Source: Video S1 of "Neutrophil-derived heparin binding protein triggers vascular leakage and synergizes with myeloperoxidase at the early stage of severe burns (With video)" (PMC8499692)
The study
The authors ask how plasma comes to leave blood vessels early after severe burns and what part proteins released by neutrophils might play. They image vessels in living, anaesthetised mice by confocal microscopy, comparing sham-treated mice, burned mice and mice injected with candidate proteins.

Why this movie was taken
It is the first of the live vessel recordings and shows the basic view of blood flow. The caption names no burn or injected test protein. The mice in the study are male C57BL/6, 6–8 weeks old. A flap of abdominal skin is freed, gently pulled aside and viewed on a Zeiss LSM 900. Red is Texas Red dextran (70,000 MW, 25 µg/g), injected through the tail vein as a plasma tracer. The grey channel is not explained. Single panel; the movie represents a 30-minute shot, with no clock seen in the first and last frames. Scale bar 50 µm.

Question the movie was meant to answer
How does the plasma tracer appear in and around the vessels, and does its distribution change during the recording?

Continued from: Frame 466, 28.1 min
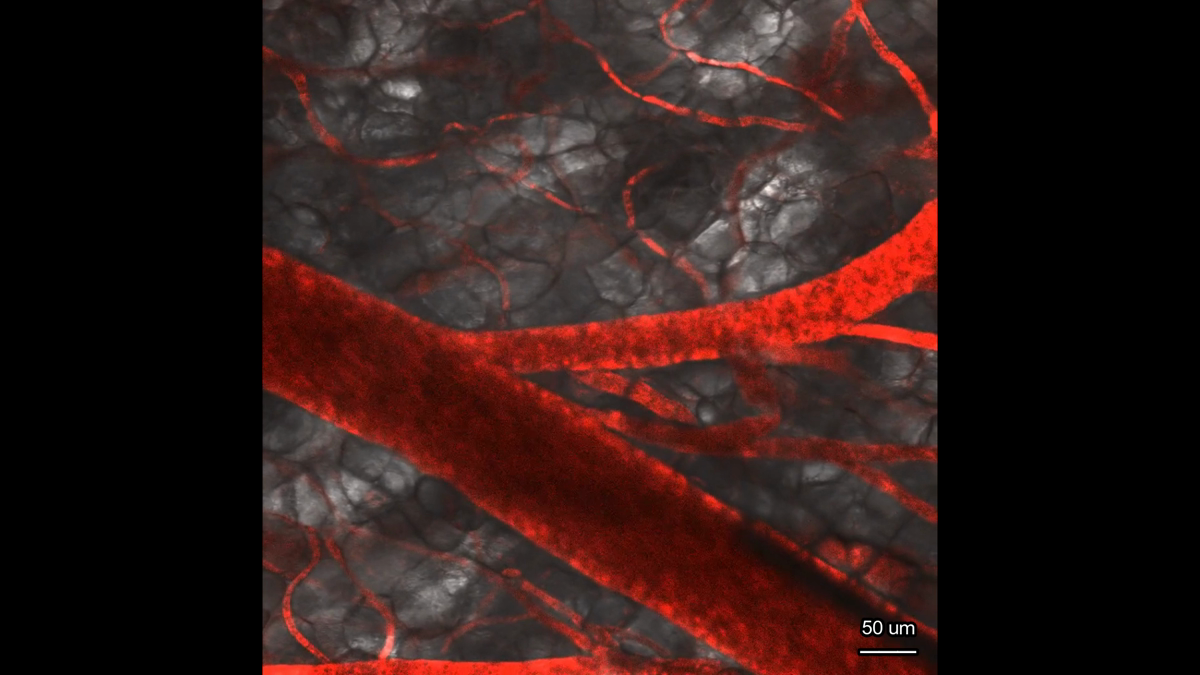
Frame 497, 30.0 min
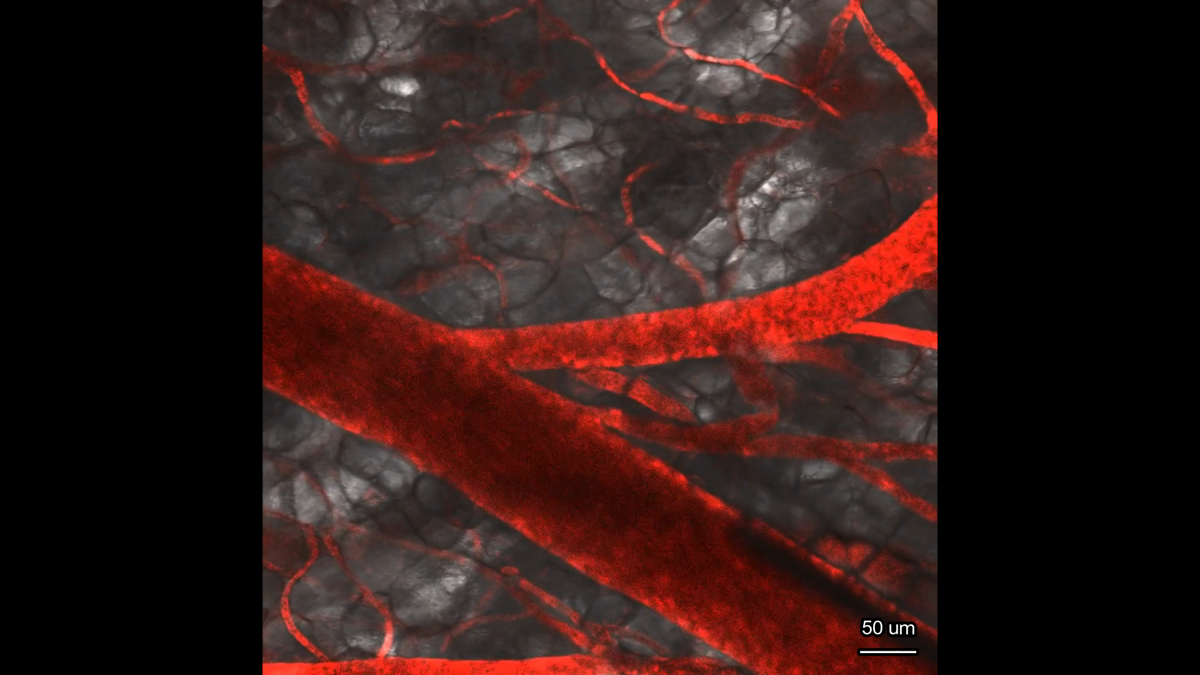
The endothelium retains the 70 kDa dextran to the end of the 30-minute recording. The fat-cell borders along the wide vessel, its branch and the fork are still dark, the remaining haze by the upper-right capillaries has not spread, and lumens stay well filled. No rapid or cumulative leak is visible, as expected of a working barrier, although a slow loss below detection cannot be excluded and this movie has no burned vessel for comparison.

Blood is still flowing, but unevenly. Red cells rearrange fully between scans in the large branch, while small dark specks in the short vessel creep toward the fork by about 3 µm per scan and its gap stays fixed. The narrow joining vessel, once speckled with cells, is now bright with tracer along nearly its whole visible length. The wide vessel's beaded margin breaks up and re-forms, then looks smoother, so the beading probably reflects passing cells and plasma pockets, not cells stuck to the wall. Calibres hold as the bed drifts slightly. The bright capillary segment above the branch persists, so stalled plasma and best focus remain unseparated.

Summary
Skin vessels carry red cells in plasma past fat cells, while the endothelium lets water and small solutes cross but largely holds back proteins. Texas Red dextran, close to albumin in mass but bulkier (PMC4368817), tests that barrier. From 0 to 30 min the dextran stayed in well-filled lumens, and the fat-cell borders beside the main vessels stayed dark. Red cells, which exclude dextran, made a dark mottling in the large branch that was wholly replaced between scans 18 s apart, so blood there kept flowing, at unknown speed and direction. Two side vessels were nearly stagnant: in the short vessel at the fork, speckle crept toward the fork at about 9 µm per minute late on, and in the narrow joining vessel it moved away from the branch at 1–2 µm per minute. Main calibres held steady, without clear constriction or dilation. From about 19 min vessels and fat cells drifted together, by about 18 µm by the end, probably as the flap moved or settled. This brought another vessel into view at the edge of the imaged field and changed which capillaries were in focus, with no sign of new growth or leak. The widest vessel is probably a venule or small vein.

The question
The tracer appears as plasma inside vessels: mottled where red cells crowd the branch, brighter at the wide vessel's margins and patchy in capillaries. Its distribution between blood and tissue does not visibly change. The frames at 0.0, 11.3 and 18.9 min, before most of the drift, show this best, and tissue signal is flat over that time. After 20 min tissue signal rises by under a fifth, equally near and far from the main vessels and alongside a similar rise in the large branch, which points to changed focus or brightness, not a leak spreading from walls. In this study's movie of mice given recombinant HBP, signal beside vessels rises several-fold in 15 min. The hazy patches do not spread, and parts resolve into vessels. The movie clearly answers the question for obvious leak, but only partly for slow leak, because focus shifted. Without a burned comparison, it cannot show what burns do.

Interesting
1. The narrow vessel joining the large branch loses its red-cell shadows from the junction outward over about 25 min, while the remaining speckle creeps away from the branch. It is probably a nearly stagnant side vessel into which cell-poor plasma from the branch's margin is slowly drawn. Confidence is high for near-stagnation and moderate for plasma replacement, since cells settling out of focus could look similar and the late signal reaches the display limit. Labelled red cells and z-stacks would test it.

2. Some capillary segments, including one above the branch, stay bright at the same tissue position from 0 to 30 min. They could be stretches in best focus, more likely because many capillaries share such fixed patterns, or stalled plasma columns, plausible beside near-stagnant vessels. Confidence is low. Fast z-stacks with labelled red cells would separate these.

3. Rounded, tracer-bright patches beside the wide vessel persist from the start and dim only slightly by 30.0 min. Their fine texture changes from scan to scan about as strongly as in the flowing branch, so they are probably a perfused vessel seen between or through fat cells; leaked dextran or dextran taken up by cells should stay still. Confidence is moderate. Z-stacks with endothelial and macrophage labels, begun before injection, would distinguish these.

